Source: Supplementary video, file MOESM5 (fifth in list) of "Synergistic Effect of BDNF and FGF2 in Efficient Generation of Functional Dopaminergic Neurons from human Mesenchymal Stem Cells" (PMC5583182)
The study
The authors treat human mesenchymal stem cells from bone marrow, adipose tissue or dental pulp with a neuronal induction medium containing FGF2, with or without BDNF added on day 9, and compare the resulting cells by shape, markers and calcium imaging.

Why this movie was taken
It is one of nine recordings (three cell sources; uninduced, FGF2, FGF2 + BDNF). Here, adipose-derived cells were induced for 12 days with FGF2 and no BDNF (the medium also contains EGF and B27). Cells are loaded with the calcium dye Fura Red AM (10 µM) and imaged on a confocal microscope at 488 and 457 nm; the ratio of the two signals reports calcium. Dye signal appears in colour over a grey image that looks like transmitted light; which colour is which channel is not stated. Baseline is recorded, then 50 mM KCl is added to depolarise the cells. Recordings are described as 3 min; the time of KCl addition, frame interval and scale are not given for this file. Single panel, no clock.

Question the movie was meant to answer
Does the calcium signal in these cells change when KCl is added, and if so how and where?

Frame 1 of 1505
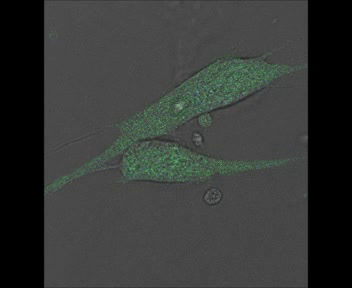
Two adipose-derived stromal cells, 12 days into FGF2 induction, lie side by side and appear to be at rest, presumably before KCl. Both have broad bodies drawn out into tapering processes, the larger cell at both ends and its neighbour mainly at one. This shape fits early neuron-like remodelling, but also an ordinary spindle-shaped stromal cell, so only function can help separate them.

Fura Red AM crosses the membrane and is trapped once esterases cleave it. Dye fills both bodies and extends along the processes, so these cells probably have intact membranes and active esterases. Of the small round bodies nearby, one touching the larger cell holds dye, while others show little; they may be blebs, dying cells or debris.

Resting cells keep cytosolic calcium near 100 nM by pumping it out and into the ER. Raising external K+ to 50 mM should depolarise them and, if they have working voltage-gated calcium channels, let calcium in. Calcium binding lowers Fura Red emission excited at 488 nm relative to 457 nm, so a rise would shift the balance between channels rather than simply brighten the cell. For now the grainy signal is fairly even, with no clear calcium hotspot; one frame cannot establish a stable baseline.

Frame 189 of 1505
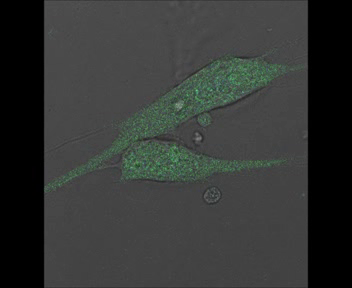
Both cells hold a steady calcium balance over this stretch: the mix of the two Fura Red signals fluctuates from frame to frame, but shows no sustained shift in either body or along the processes. Calcium entry and leak are therefore probably matched by pumping back across the plasma membrane and into the ER. Either KCl has not yet arrived, or any response is too small to see in this noisy overlay.

No calcium wave or transient crosses either cell. In other work, unstimulated mesenchymal stem cells often show slow spontaneous oscillations driven by IP3-mediated ER release, with periods of a minute or more. If the 3 min recording is evenly sampled, this interval covers only about 20 s, too short to rule them out.

The cells keep their dye and their outlines, with no swelling or new blebbing, which supports intact membranes and makes this a usable baseline.

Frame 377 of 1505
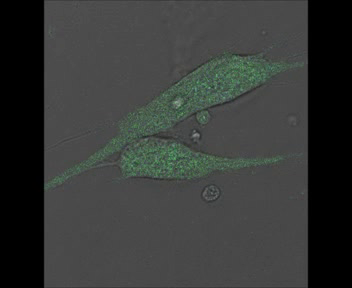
Both cells keep their calcium balance through what looks like a disturbance of the bath. At the start of this stretch, about 22 to 27 s in if sampling is even, the transmitted image darkens by about 6% and recovers unevenly while the whole field slides a little. A pipette entering the dish to deliver KCl would probably do this, though nothing marks it as the addition. Afterwards the dye signal in both bodies returns to its starting level, within about 3%, with no wave or step that both cells share.

A shared step is what KCl would be expected to produce if these cells had enough voltage-gated calcium channels. With typical internal K+, 50 mM outside moves the membrane to roughly -30 mV (PMC7711227), enough to begin opening L-type channels, and in excitable cells calcium then climbs within seconds. No rise for about 20 s after the disturbance fits either KCl that has not reached the cells or too few channels, and the movie cannot yet separate these.

The processes neither retract nor swell, and the cells move together with the surrounding debris, so their small displacement is field movement and not migration.

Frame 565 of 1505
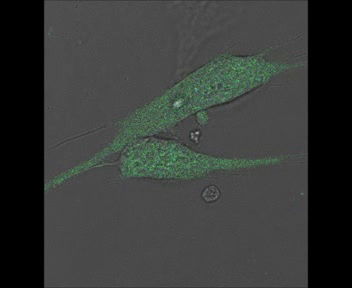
Both cells leave their resting level in this interval: the Fura Red signal begins a slow rise that does not fall back. The body attached to the larger cell and the thicker parts of the processes begin first, at about 52 to 55 s with even sampling, the smaller cell's body follows near 56 s and the larger cell's near 61 s. By the end the smaller body is about 14% above its baseline and the larger about 7%, too little to see through the grain of single frames. Thin parts have more membrane per unit of cytosol, so calcium entry through the membrane would be expected to register there first.

Dye-laden particles stream past just before and during the start, with another small jolt of the field, so fresh medium is probably reaching the cells. This makes a response to KCl plausible, but both Fura Red channels rise together, and calcium binding alone should push them apart. The focal plane also starts to shift, sharpening the fine fibres beside the processes, and it could contribute to the brightening.

A few small dark specks in the broad part of the larger cell are probably vesicles or other organelles that exclude dye. The sharper fibres should not be read as new outgrowth. The attached body looks less round; it may be deforming, but focus could explain that too.

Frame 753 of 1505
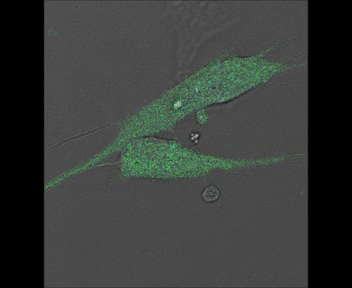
The signal now climbs steadily in both cells. By the end of this stretch the smaller cell's body stands about 50% above its baseline and the larger cell's about 27%, so the smaller cell leads. The basal parts of the processes and the body attached to the larger cell have also brightened and are already levelling off, while the thinnest outer tips gain little. Nothing sweeps from one cell to the other; each cell brightens across its whole body, as expected if a change in the bath acts on both.

A slow rise in depolarised cells could come from KCl mixing gradually into the dish, from a low density of voltage-gated calcium channels, or from ER release added to entry. In excitable cells, voltage-gated entry normally builds within seconds, so this pace does not by itself identify the channel. Both Fura Red channels grow almost in proportion, which points to more dye in the optical section as well as any calcium rise. Fibres and debris outside the cells change focus on nearly the same schedule, so part of the brightening is probably focus.

With even sampling, about 90 s have passed. Both cells keep their dye and attachments, so gross membrane damage is unlikely.

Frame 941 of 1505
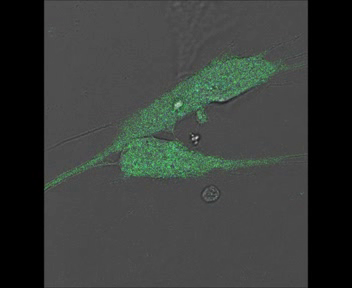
Both cells keep gaining signal, and the larger one is now catching up. The smaller body reaches about 80% above baseline and begins to slow, while the larger body passes its half-way point and reaches about 55%. The rise is smooth and cell-wide, with no step or wave. The weaker Fura Red channel has gained slightly more than the stronger one. A change in dye amount or focus alone should leave their balance unchanged, so this small shift is the better hint of a real calcium change, although display scaling could also produce it.

The larger cell also changes outline. Beside the attached body its margin draws inward, and because the opposite margin moves in as well, the middle of the cell narrows by about 7% in this interval. The retreat leaves a bright, thick-looking edge and makes the attached body stand out. A calcium rise can activate myosin and cause such a local contraction, but the shifting focal plane may exaggerate it.

A fine strand from a pointed corner of the larger cell across the gap to its neighbour becomes clearer as this happens. It was already faintly present, so it is probably a membrane tether, and nothing shows a signal passing along it. With even sampling, about 112 s have passed.

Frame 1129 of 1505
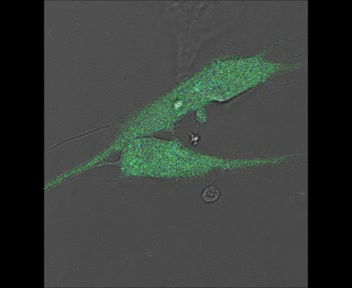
The rise slows and both cells settle at a new, higher level. With even sampling the smaller body levels off near 120 s and the larger near 130 s, at roughly 95% and 75% above their baselines. If the signal follows calcium, influx and removal have come back into balance at a higher setting, as happens when a sustained depolarisation holds some entry open. The weaker Fura Red channel has grown about 10% relative to the stronger one since the start. Most of the brightening is therefore shared by both channels and cannot be assigned to calcium alone, and focus outside the cells also stops changing at about this time.

A small patch beside the larger cell's dark specks follows the same climb. It was already slightly brighter than its surroundings and stays about a quarter brighter than the body, without spreading or flashing. It is therefore probably dye concentrated in an organelle, since AM dyes can accumulate inside organelles; a local calcium puff would fade within a second or so.

The strand between the cells stays in place, though faint in single frames. The larger cell's middle keeps its narrowed outline. With even sampling, about 135 s have passed, and both cells remain loaded and attached.

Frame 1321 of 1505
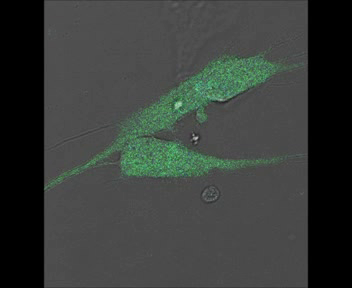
Both cells hold the raised level: the signal in their bodies stays within a few percent of its plateau, with no wave and no return toward baseline. If it reports calcium, the cells are sustaining a new balance and not producing a brief transient. Spontaneous oscillations in human adipose stromal cells, with periods of 26 to over 500 s and a median near 100 s (PMC4999807), rise and fall again, so this smooth, one-way climb in two cells together does not look like one. A very slow oscillation cannot be excluded within a record of about 158 s, if sampling is even.

The bright patch in the larger cell stays at one place and keeps the same contrast with the body around it. This supports dye held in an organelle over a single calcium puff, although repeated local release cannot be excluded.

The attached body now looks like a rounded, dye-filled head on a narrow neck, suggesting a stalked bleb or protrusion. The margin beside it has drawn back, which probably exposes the neck; focus could add to this shape. Both cells keep their dye and processes, so whatever changed in the bath has not grossly injured them.

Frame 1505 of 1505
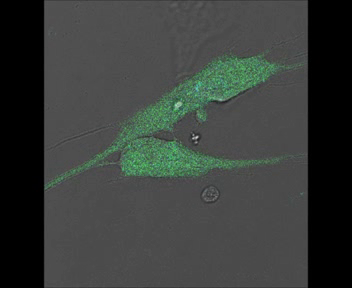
Both cells end the recording at the raised level, about 80% above baseline in the larger body and 90% in the smaller, with no decay over the last 50 s or so if sampling is even. A lasting, cell-wide rise that starts after the bath is disturbed is what a response to KCl would look like. It is slow, taking 50 to 60 s for most of the climb, so it resembles gradual depolarisation with sustained entry more than the abrupt spike of a mature neuron.

The evidence for calcium itself is weaker. Both Fura Red channels nearly doubled, and their balance moved by only about 10%. More dye in the optical section, from a focal shift or from thickening of the contracting cell, probably explains part of the rise. The calibrated ratio, a marked addition time, a channel blocker such as nifedipine and an ionophore control would be needed to settle this.

The larger cell's small dye patch persists at the same site, further favouring dye held in an organelle. The separate pale, dark-rimmed spot nearby looks refractile, perhaps a vacuole or lipid droplet, and should not be read as calcium.

The thin strand between the cells is still there and the stalked body stays attached and loaded. Both cells keep their processes.

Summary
Two adipose-derived stromal cells, 12 days into FGF2 induction, rest quietly and then rise slowly to a higher Fura Red signal that lasts to the end. Pumps normally hold cytosolic calcium low, while 50 mM KCl should depolarise the membrane and, where enough voltage-gated calcium channels work, let calcium in.

If the 3 min are evenly sampled, the baseline is flat. At about 22 to 27 s (frames 187 to 225) the transmitted image darkens briefly and the field slides, as if a pipette had entered the bath, and from about 46 to 62 s (frames 387 to 520) dye-laden particles stream past. The signal starts to climb in the attached body and processes at 52 to 55 s, in the smaller body at 56 s and in the larger at 61 s. It passes half-way at about 87 s and 98 s and levels off by 120 to 130 s. The bodies end about 90% (smaller) and 80% (larger) above baseline; the thinnest process tips barely change. During the climb the larger cell narrows in its middle.

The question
The signal does change: a slow, cell-wide, sustained rise in both cells (compare averages around frames 1 to 180 and 1100 to 1505), with processes first, the smaller body next and the larger last, and no wave between cells. The disturbances before it make KCl the likely trigger, but the addition is unmarked, and the rise follows the first disturbance by about 30 s.

That the rise is calcium is less certain. Both channels nearly doubled, while their balance moved by only about 11%, and fibres and debris outside the cells changed focus over the same period. Focus or cell thickening probably explains part of the rise; the small shift in balance is the better candidate for calcium. In the paper's other adipose recordings, cells given FGF2 plus BDNF brighten by about 75% with a much larger shift in balance, and uninduced cells also brighten by up to about 30% as focus shifts. This movie therefore supports a modest response but does not show on its own that voltage-gated channels caused it.

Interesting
The larger cell's middle draws in by about 15% from both sides, mostly between frames 530 and 1100, alongside the signal rise. Calcium-activated myosin could contract it, though focus may exaggerate the change; confidence is moderate to low. A membrane dye in z-stacks, and blebbistatin before KCl, would test it.

The body attached to the larger cell starts round (frame 1), becomes irregular (753) and looks like a head on a narrow neck (1505), partly because the cell margin beside it retreats. Its signal rises with the cell's and among the first, so it may be a bleb continuous with the cytoplasm; a separate vesicle is possible. Photobleaching the head to see whether dye refills it would test continuity.

The larger cell's fixed patch is slightly brighter than its surroundings from the start and about a quarter brighter from roughly frame 620, rising with the cell. It probably marks dye trapped in an organelle; repeated local calcium release is less likely. Lysosome, mitochondria and ER markers would identify the site.

Thin strands link the cells, one across the gap and another from the smaller cell's blunt end to its neighbour's process. They could be adhesive tethers or cytoplasmic bridges; I am fairly sure they exist, but unsure they connect cytoplasm. Actin labelling and dye injection into one cell would tell.

